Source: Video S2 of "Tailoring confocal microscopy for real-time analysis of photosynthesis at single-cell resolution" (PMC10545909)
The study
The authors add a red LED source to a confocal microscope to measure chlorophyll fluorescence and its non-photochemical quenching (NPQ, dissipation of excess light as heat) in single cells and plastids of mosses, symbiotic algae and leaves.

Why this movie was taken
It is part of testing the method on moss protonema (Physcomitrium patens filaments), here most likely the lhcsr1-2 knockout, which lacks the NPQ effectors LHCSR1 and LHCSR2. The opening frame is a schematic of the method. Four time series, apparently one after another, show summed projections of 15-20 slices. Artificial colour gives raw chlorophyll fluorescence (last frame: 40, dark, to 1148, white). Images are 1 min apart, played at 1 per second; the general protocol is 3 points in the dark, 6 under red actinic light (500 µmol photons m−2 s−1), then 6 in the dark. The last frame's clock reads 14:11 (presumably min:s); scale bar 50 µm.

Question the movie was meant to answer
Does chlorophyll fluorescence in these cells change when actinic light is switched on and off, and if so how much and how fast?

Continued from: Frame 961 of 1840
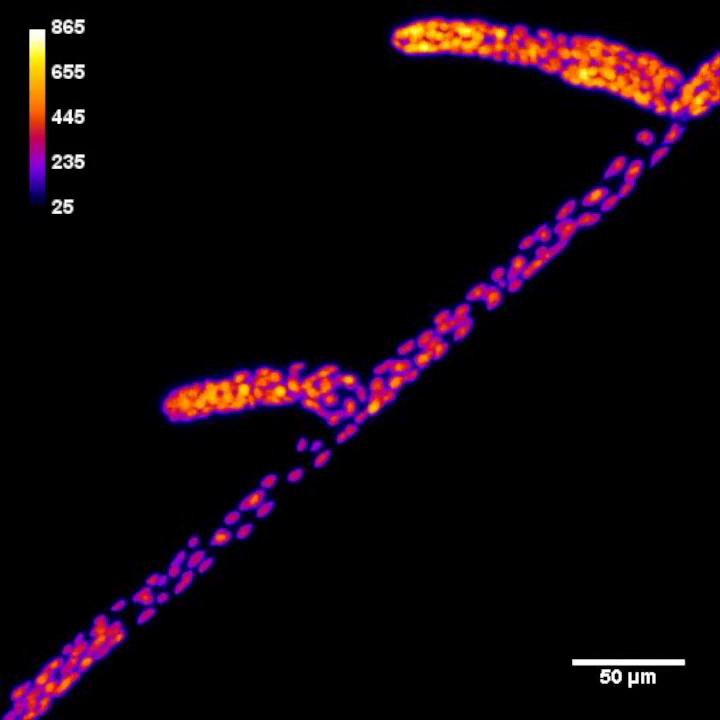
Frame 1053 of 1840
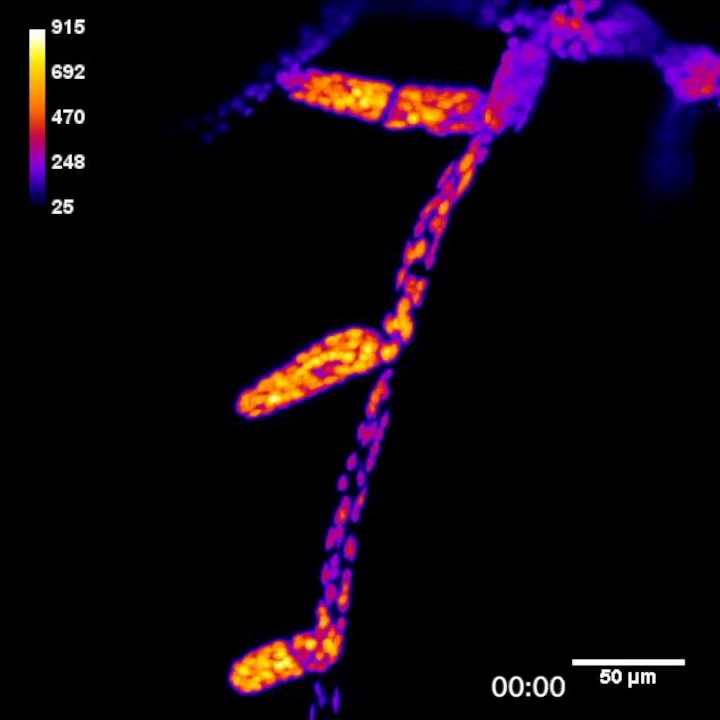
A third filament of the mutant gives a new starting level of chlorophyll fluorescence at time zero. It is presumably dark-adapted, and one image cannot show quenching. This is another mutant replicate, not the missing wild type. If the second filament's small, partly reversible quenching was real, these cells should dip when the light comes on, at image 3 by the protocol or one later, and recover about six images after that.

The filament also seems to preserve its growth order. Plastids crowd just above the middle and lower branches and thin out abruptly beyond, as if each branch arose beside its parent cell's apical cross-wall; growth would then run toward the lower end. The branches shorten in that direction, from about 90 µm with a visible cross-wall, to 70–75 µm, to roughly 40 µm, probably from oldest to youngest.

The branch cells again fluoresce more than the sparse cells, probably because plastids overlap. The dim cells at the filament's upper end are blurred, so defocus explains them better than quenching.

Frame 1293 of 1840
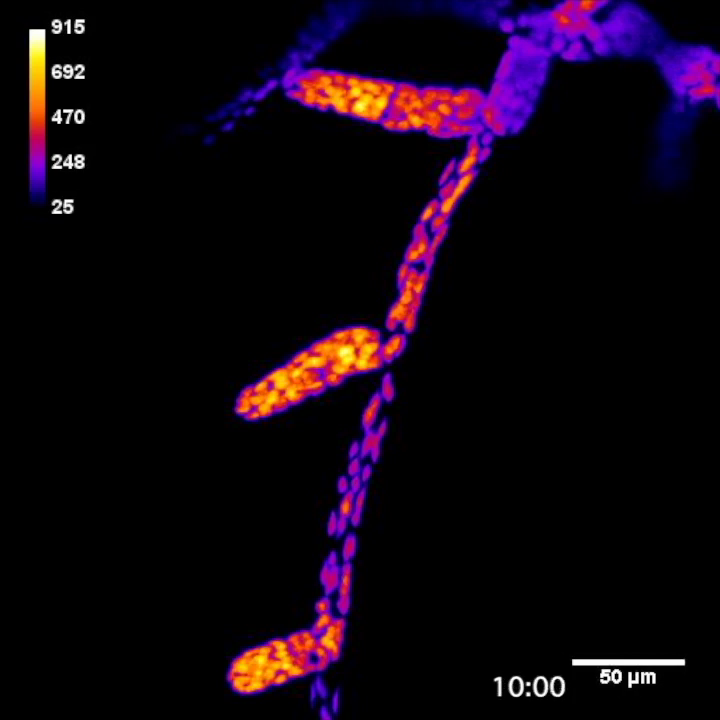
The mutant's chloroplasts dip slightly together at image 3, where the protocol puts the light, and keep most of their fluorescence afterwards. All three branches lose about 5–10% between images 2 and 3, after a dark baseline steady to within about 1%. They regain part of this at image 4, then sink slowly to about 8–15% below their dark level by images 8–9. The dip is shared, leaves the cells' outlines and sharpness unchanged and reaches cells with different plastid patterns, so it is hard to explain by local overlap; quick PSBS-dependent quenching that eases as carbon fixation starts up is one possibility, and a focal change is not fully excluded. At image 10 the branches gain about 3–7%. If this light lasted six images, that is the second dark image, so the rise suits relaxing pH-dependent quenching. The inner cell of the upper branch takes part in both steps and is not a special case.

In the middle branch, plastids gradually fill the central gap, while a small plastid-free pocket appears at the base of the lower branch. Just above the middle branch, the bright cluster spreads along the cell and loses its peak signal, as expected when overlap decreases. Cytoskeletal transport is the likely cause, with no demonstrated dependence on actinic light.

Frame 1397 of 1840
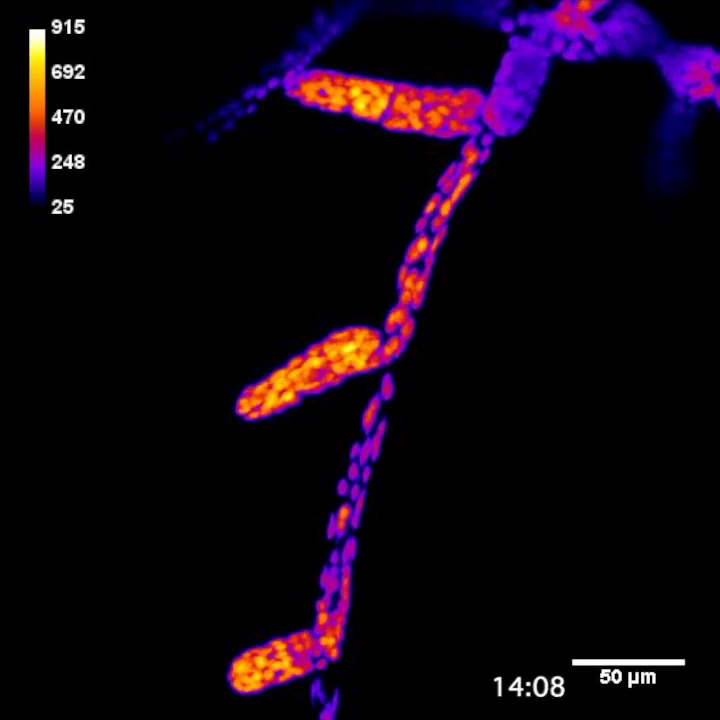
The mutant's chloroplasts hold level, with a slight fall, through about four more minutes of probable darkness, so the small rebound at image 10 was already complete. The branches stay about 3–10% below their starting signal; the lower branch slips by about 4%, while the inner cell of the upper branch keeps what it regained. A rebound that ends this soon is expected if only fast pH-dependent quenching is being released, and it repeats the second filament's behaviour on a similar scale. Any PSBS contribution is therefore small but recurs. Slow zeaxanthin-linked quenching would not be expected to finish relaxing this soon, so the remaining deficit could be slow quenching, bleaching or plastid rearrangement.

Just above the middle branch, the plastid cluster divides around image 12. Its lowest members slide a few micrometres down to join the plastid beside the junction, which barely moves, while the rest stay behind. Such selective travel in darkness again suggests cytoskeletal transport. The pocket at the base of the lower branch has closed, so it was probably a passing gap between plastids.

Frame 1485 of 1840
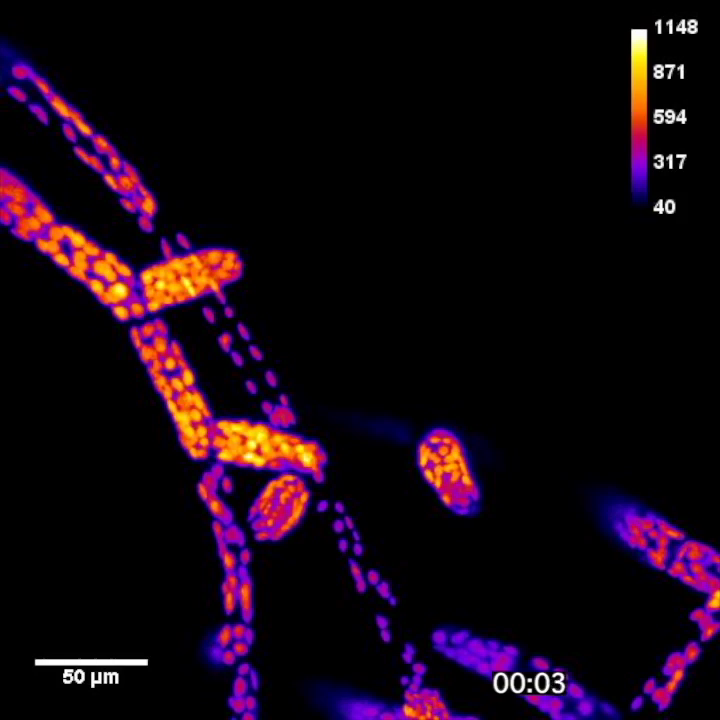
A fourth protonema sample now gives its starting chlorophyll fluorescence at time zero, presumably dark-adapted, so no quenching can be judged yet. Its title again says NPQ mutant but numbers the movie Video 1 rather than Video 2. The separate Video 1 shows different filaments and its titles do not mention a mutant, so this is probably a labelling slip; a deep, reversible fall would point to wild type instead.

The main filament differs from the earlier ones: its upper cells are packed with rounded plastids, as in chloronema, while the cell below the lower branch has fewer, longer plastids, as in caulonema. Both branches arise just above their parent cells' cross-walls, suggesting downward growth, so this may be the chloronema-to-caulonema transition, which auxin promotes in this moss (PMC8912492). The packed cells again fluoresce most, probably through overlapping plastids. A sparse second filament crosses nearby, and its well-separated plastids should give a reading less affected by overlap. If weak PSBS-dependent quenching exists, the cells should dip when the light comes on, around image 3, and recover about six images later.

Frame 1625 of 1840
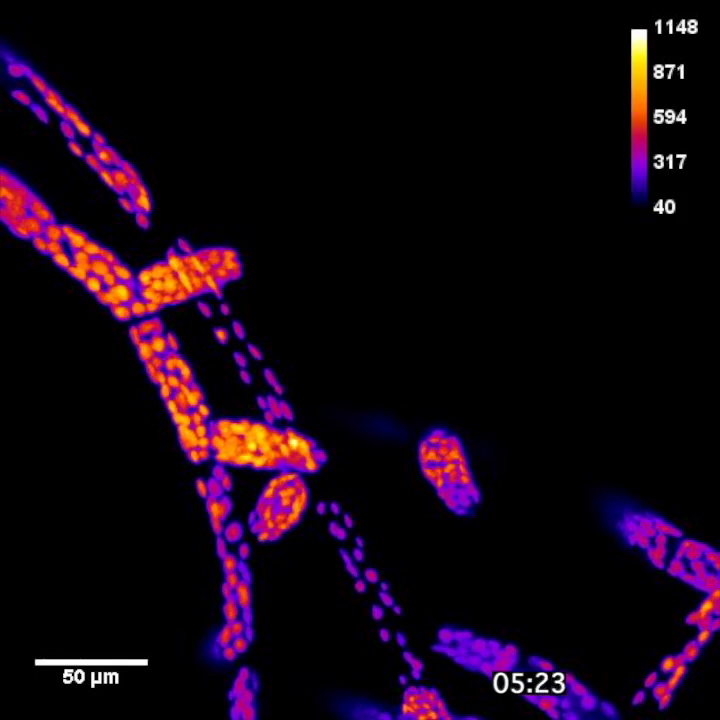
The fourth sample's chloroplasts show a small shared quenching at image 3, the protocol's first image under light, but nothing as deep as wild type, so the mutant reading gains support. The upper branch loses about 7% of its fluorescence in that one image, and the lower branch, the packed main cells and the oval cell just beneath the lower branch about 4–6%. All then stay nearly level to image 5. Plastid positions and sharpness hardly change at the step, so a quick pH-dependent quenching, probably through PSBS, explains it better than overlap. The isolated oval cell on the lower branch's far side falls much more, by about 19%; it may quench more strongly, or lie near the edge of the imaged depth and have lost signal to a focal shift as well. The crossing filament's separated plastids change by no more than about 2%, but stray light could hide a small dip in plastids this dim. The faint haze beside the isolated cell brightens a little at the same image, as stray light would cause.

In the crossing filament, plastids clumped above the lower branch spread apart, and others shift individually; cytoskeletal transport is likely, with some movement already under way before image 3.

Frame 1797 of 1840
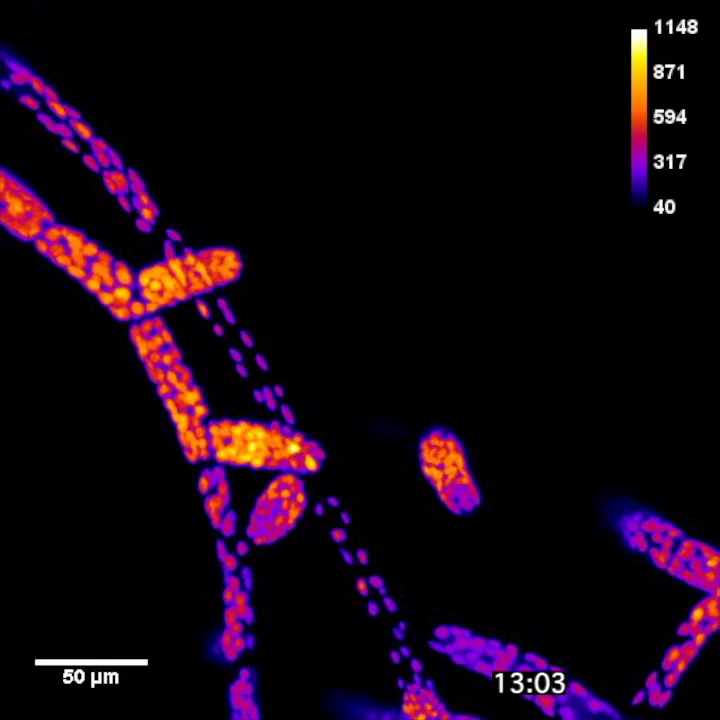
The fourth sample's chloroplasts stay slightly quenched to image 8 and then recover together at images 9 and 10, which fits six images of light from image 3. The two branches regain about 9–11% of their starting fluorescence in those two images, the packed upper main cell about 8%, and all return to within a few percent of their dark level; a slow decline of about 1–2% per image follows. The isolated oval cell rises from about 76% to 93–95%. The oval cell beneath the lower branch regains only about 4% and then dims, so its plastids or depth probably changed as well.

Release within two minutes of darkness suits pH-dependent quenching relaxing as the lumen gradient collapses, probably the PSBS part. It is far shallower than in separately recorded wild-type filaments, which lose 40–50%, so the mutant reading stands. The haze beside the isolated cell shrinks at image 9, as it should when stray actinic light ends; that would lower the signal, so it cannot produce the rise. The isolated cell's large swing could still include a focal shift. The crossing filament's separated plastids show no clear rebound.

In the crossing filament, individual plastids keep creeping, and those crowded above the upper branch spread apart by image 13, losing peak signal as overlap falls. Cytoskeletal transport thus probably continues in darkness.

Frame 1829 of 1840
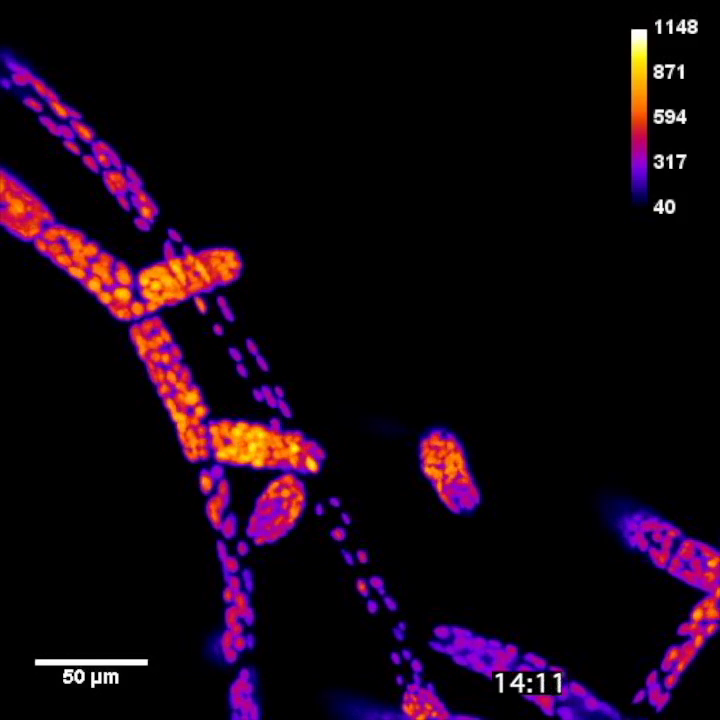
The mutant's chloroplasts add no late recovery in this last minute of darkness. The packed cells, both branches and the isolated oval cell stay within about 1–2% of the previous image. Image 14 is the fifteenth counted from zero, matching the protocol. Across the four samples no deep fall accompanied the light, as expected when lumen acidification lacks LHCSR to act on. A small dip at light onset and a partial or full return in darkness did recur, weakest in the first filament and clearest in the second and fourth, which suits PSBS acting alone. Separately recorded wild-type filaments lose about 40–50% in the light and recover much of it, so this method can show strong quenching where it exists.

Between the branches, one crossing-filament plastid slides about 4 µm down to join its neighbour, while another near the lower branch shifts roughly 2–3 µm the other way and several barely move. Opposed travel within a minute fits individual cytoskeletal transport, continuing in darkness, rather than filament drift.

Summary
Moss protonema cells absorb light through chlorophyll in their chloroplasts, and some of that energy returns as fluorescence. From other work, strong light acidifies the thylakoid lumen, and LHCSR and PSBS proteins then turn excess excitation into heat, lowering fluorescence until darkness relaxes the gradient; in this moss LHCSR does more of it and PSBS adds to it (PMC13150299). The titles call these plants an NPQ mutant; lhcsr1-2 is inferred.

Four samples were each followed for about 14–15 min, dark, light, dark. A slight rise in background, probably stray actinic light, marks the light at images 3–8 in the first series and 4–9 in the second; the other two fit images 3–8. In the packed cells a small dip came within one image of the light: 4–6% in the first filament's branch, 9–10% in the second's lower branch, 5–10% in the third and 4–7% in the fourth, where one isolated cell fell 19%. A slower decline followed in most. Darkness brought back 1–3% in the first, about 5% in the second's lower branch, 3–7% in the third and about 9–11% in the fourth's branches, within one or two images. Separated plastids in sparse cells showed no clear step. Throughout, including darkness, individual chloroplasts crept a few micrometres, probably along the cytoskeleton.

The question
Yes, fluorescence changes with the light, but only a little. It falls by about 4–10% within a minute of light onset in most packed cells, sinks slowly to about 8–19% below the dark level, and partly recovers within one or two minutes of darkness (frames 241–421, 693–861, 1125–1317, 1557–1737). The fast, reversible part is probably PSBS-dependent quenching. The slow part mostly does not return in the first two filaments; slow quenching, photoinhibition, bleaching or plastid spreading could cause it. The separate Video 1, presumably wild type, loses about 40–50% and regains much of it, so the stimulus and method can reveal strong NPQ and its absence here fits missing LHCSR. The movies do not confirm the genotype or show PSBS itself. Stray light adds signal and could hide dips of a few percent in dim plastids, focus may exaggerate the isolated cell's change, and values read from the colour scale are approximate.

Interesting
1. Chloroplasts travel individually, some toward a branch junction while neighbours stay still or move the opposite way, before, during and after the light (frames 597–961, 1797–1829). The movement is clear; cytoskeletal transport is likely, and light-independence uncertain because scanning itself supplies light. Test by tracking plastids with microtubule or actin inhibitors, kinesin mutants, and sparser scanning.

2. Short branches are packed with chloroplasts, while their long parent cells are often sparse and have plastids crowded beside the junction (frames 361, 785, 1293). Parent cells may deliver many plastids to the branch at division, or plastids may multiply there afterwards. The pattern is clear, its cause a guess. Test by imaging branch initiation with wall and plastid-division markers and counting plastids in three dimensions.

3. The residual response differs between cells: the second filament's lower branch drops at once while its upper branch sinks gradually, and the third filament's dip partly reverses while the light is presumably still on. PSBS content, cell age or the start-up of carbon fixation may differ, but confidence is low. Test by segmenting single plastids, correcting focus and stray light, and comparing lhcsr1-2, psbs and lhcsr1-2 psbs plants.

